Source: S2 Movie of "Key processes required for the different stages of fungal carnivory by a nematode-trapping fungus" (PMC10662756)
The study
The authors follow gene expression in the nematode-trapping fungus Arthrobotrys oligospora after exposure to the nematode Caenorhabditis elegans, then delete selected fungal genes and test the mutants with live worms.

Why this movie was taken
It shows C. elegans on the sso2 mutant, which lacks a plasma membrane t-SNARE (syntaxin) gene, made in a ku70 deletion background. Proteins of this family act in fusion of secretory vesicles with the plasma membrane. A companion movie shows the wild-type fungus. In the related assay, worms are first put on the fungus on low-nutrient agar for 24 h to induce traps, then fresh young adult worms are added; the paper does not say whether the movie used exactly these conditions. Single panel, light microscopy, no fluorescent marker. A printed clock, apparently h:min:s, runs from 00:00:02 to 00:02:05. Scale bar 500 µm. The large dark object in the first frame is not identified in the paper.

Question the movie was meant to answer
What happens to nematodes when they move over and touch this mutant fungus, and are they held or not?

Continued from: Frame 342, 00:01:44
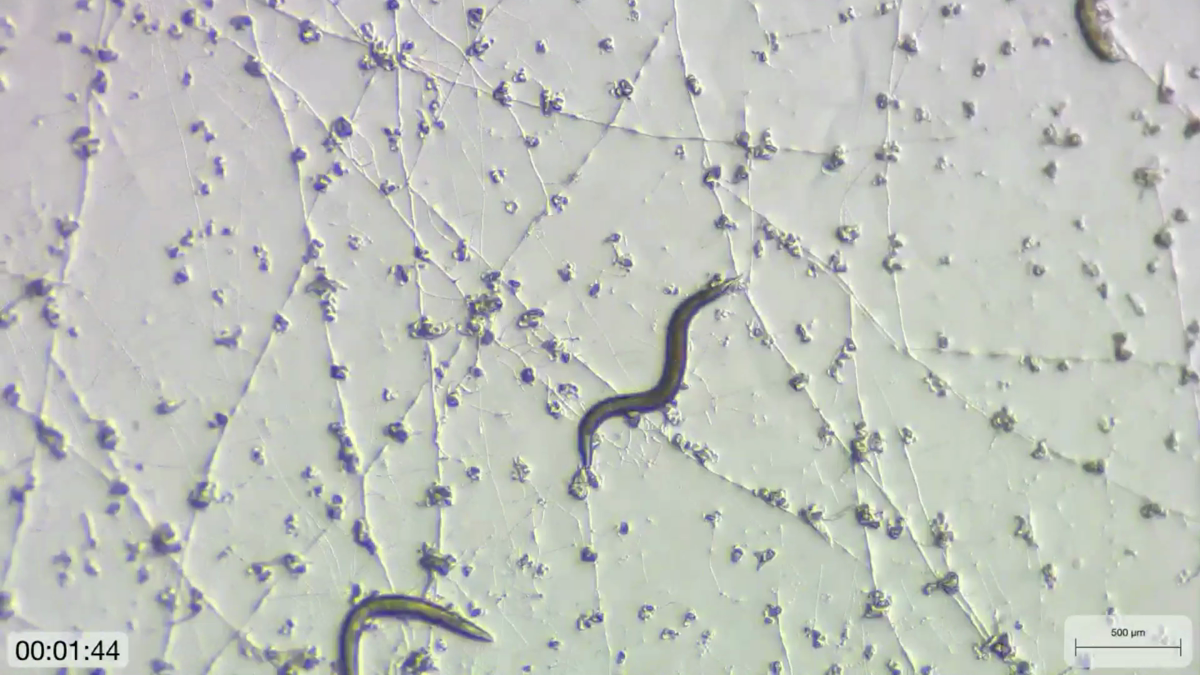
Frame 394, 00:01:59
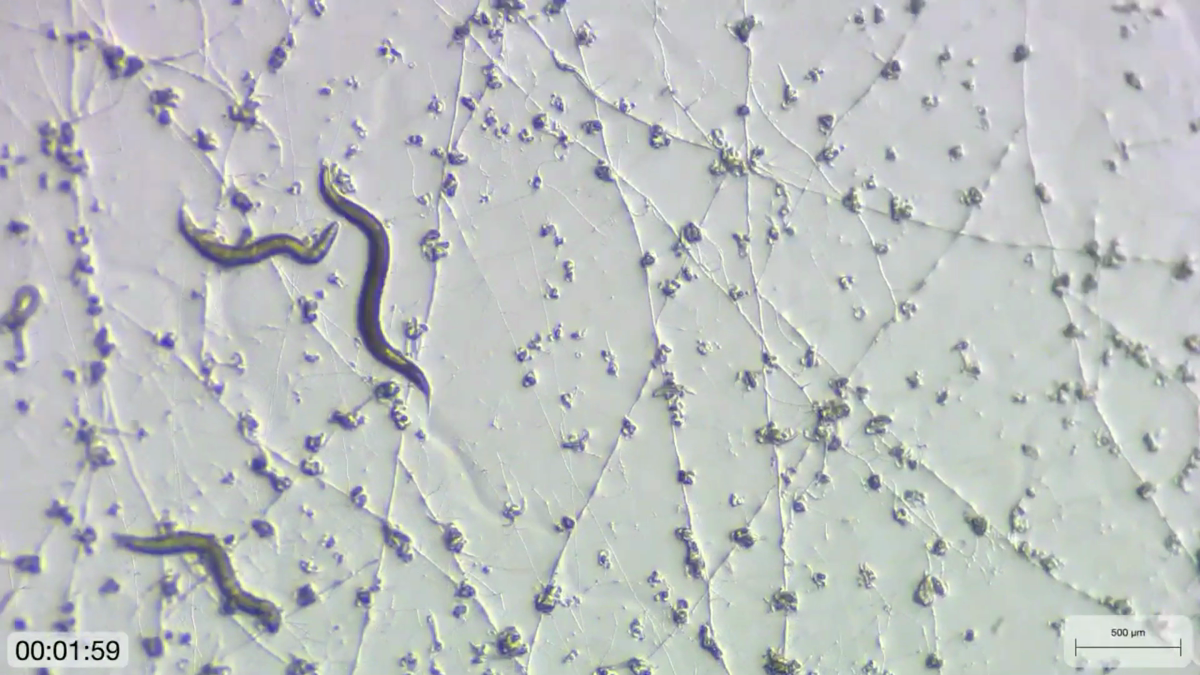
The delivered adult comes free of both contacts left open in the last note and keeps crawling head first, so the mutant's traps again fail to hold it. Within two seconds the head has left its cluster, whose loops stay put as the flank passes, and the tail has left its strand. Rearward-travelling bends then carry the head about 3.5 mm in 15 seconds, roughly 230 µm/s, with no visible reversal. Midway, the head reaches a further cluster and passes it within about three seconds. The groove behind the tail copies the body's waves, confirming a crawling track, not a tether. This again fits traps that form without Sso2 but carry too little working glue.

The worm has looped back to ground it crossed earlier. The curved, intact-looking adult lies in the place and posture of one partly seen at 0:55, with small lumps, probably trap loops, against its bend. The other two still adults are the bent worm the crawler touched and the one near its second reversal. All three have therefore stayed put for about a minute, apart from the bent worm's pushed end. Residual capture, or fungus growing on worms already dead, could explain this. The crawler's head now lies beside a cluster and the bent adult's end, too recently to judge release.

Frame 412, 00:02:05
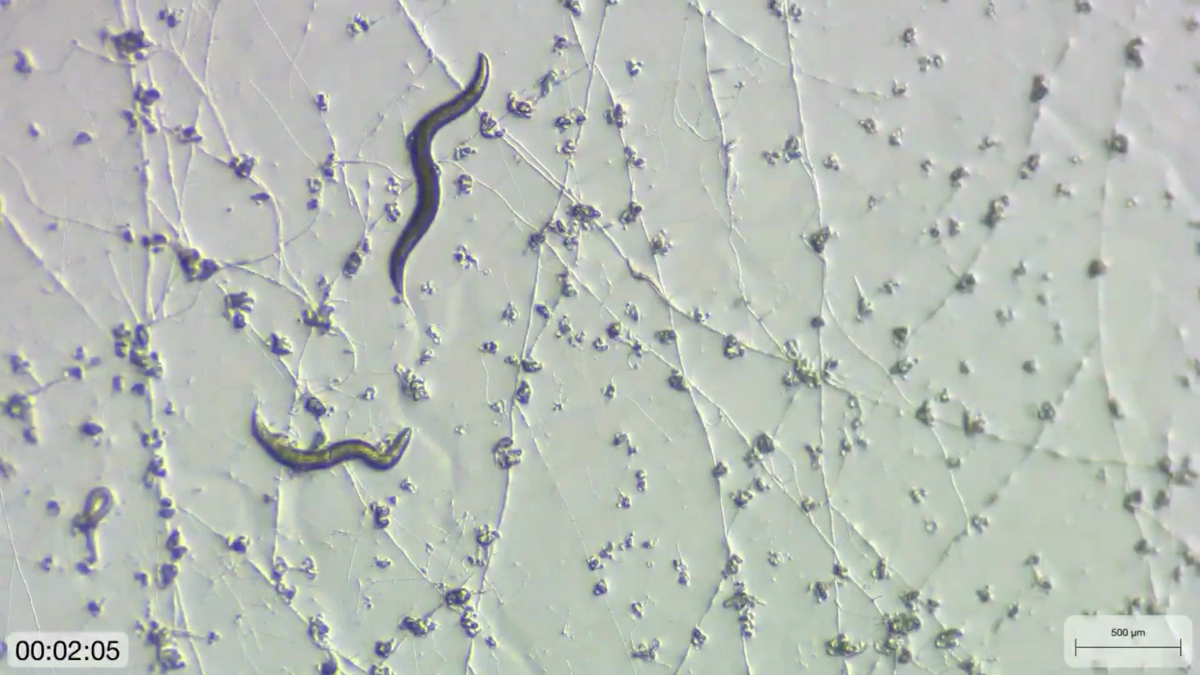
The delivered adult comes free of the contact left open in the last note, so it ends the movie still crawling through the mutant's traps. Its head is past the cluster within about a second. The flank and then the tail slide by the same loops, which stay in place, and the tail is clear about four seconds after the head. Head and tail each advance about 1.5 mm in six seconds, near 250 µm/s, so the contacts have left no lasting drag.

The still adult neither bends nor shifts as the crawler brushes its end, again suggesting death or severe weakness. It and a small looped worm remain among traps, so residual capture cannot be excluded.

Over two minutes, many brushes with traps never became lasting capture of this adult. That supports Sso2 being needed for grip rather than for building loops, probably by delivering adhesive through exocytosis. However, one worm, without visible glue or the wild type alongside, cannot prove that mechanism.

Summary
In wild-type *A. oligospora*, looped trap cells carry adhesive that holds a worm until hyphae penetrate and digest it. The *sso2* mutant still builds many loop clusters (00:02). A pick leaves a dark, active adult *C. elegans* among them by 00:04. It flexes in place, then crawls head first by 00:25, slowly at first, perhaps because of handling. Its head frees itself from clusters, and it reverses three times: twice with deep turns (00:37-00:44 and 00:54-00:57), and once straight back over a dense hyphal junction (01:13-01:15) that it had just crossed. It leaves that junction again by 01:18 and makes long runs, mostly at roughly 200-270 µm/s. By 02:05 it has come back near its earlier path, still crawling. The final frame shows the same bent adult and small looped worm seen at 00:02, recognizable by shape and neighbouring traps, and neither has left its place. The likely explanation is that Sso2 helps deliver adhesive to the trap surface by exocytosis, so traps form but grip poorly. The glue itself is not visible.

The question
The one worm that can be followed is not held. It moves over and against many mutant traps and leaves each one, with at most brief sticking. The best evidence is at 00:33-00:37 (head, flanks and tail pull past clusters), 01:06-01:18 (the body crosses the junction forward, backward and forward again) and 01:59-02:05 (the whole body passes a cluster). In the companion wild-type movie, a worm's head is held at one trap from about 10 s, and its body thrashes around that point for nearly two minutes. In other work, all wild-type worms were caught at once by wild-type traps (PMC12237271). The movie answers clearly for this adult, but only partly for the mutant. Other worms stay still among traps with unknown histories, so occasional capture remains possible. No *ku70*-only control is shown, and the movie cannot show whether absent glue, altered glue or weak loops cause the escape.

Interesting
1. Pale, granular adults lie still among traps (00:02-02:05), three of them at the same spots about a minute apart. They may be residual captures or worms that died otherwise. That at least one is dead or severely weakened is likely, since the crawler's long contact (00:57-01:05) drew no obvious response; one end was pushed into a steeper bend and stayed there, probably passively. The cause is uncertain. Test: follow marked live and heat-killed worms from addition, and stain for hyphal penetration.

2. The head lies at trap clusters just before at least two of the three reversals (00:54 and 01:13). Traps may bind briefly, or *C. elegans* may avoid touch or a fungal chemical. Confidence is low, because spontaneous reversals are common. Test: compare reversal rates on *sso2*, *ku70* and trapless fungus, using touch- and chemosensory-defective worms.

3. The crawler stays fast after repeated contacts (near 280 µm/s at 00:44-00:49 and 250 µm/s by 02:05), with only short slow spells near traps (00:31-00:33, 01:07-01:09, 01:31-01:35). Little glue may be transferring to its cuticle, or its propulsion may overcome it. Confidence is moderate for sustained speed, low for the cause. Test: label adhesive on traps and cuticles, and measure pull-off force.

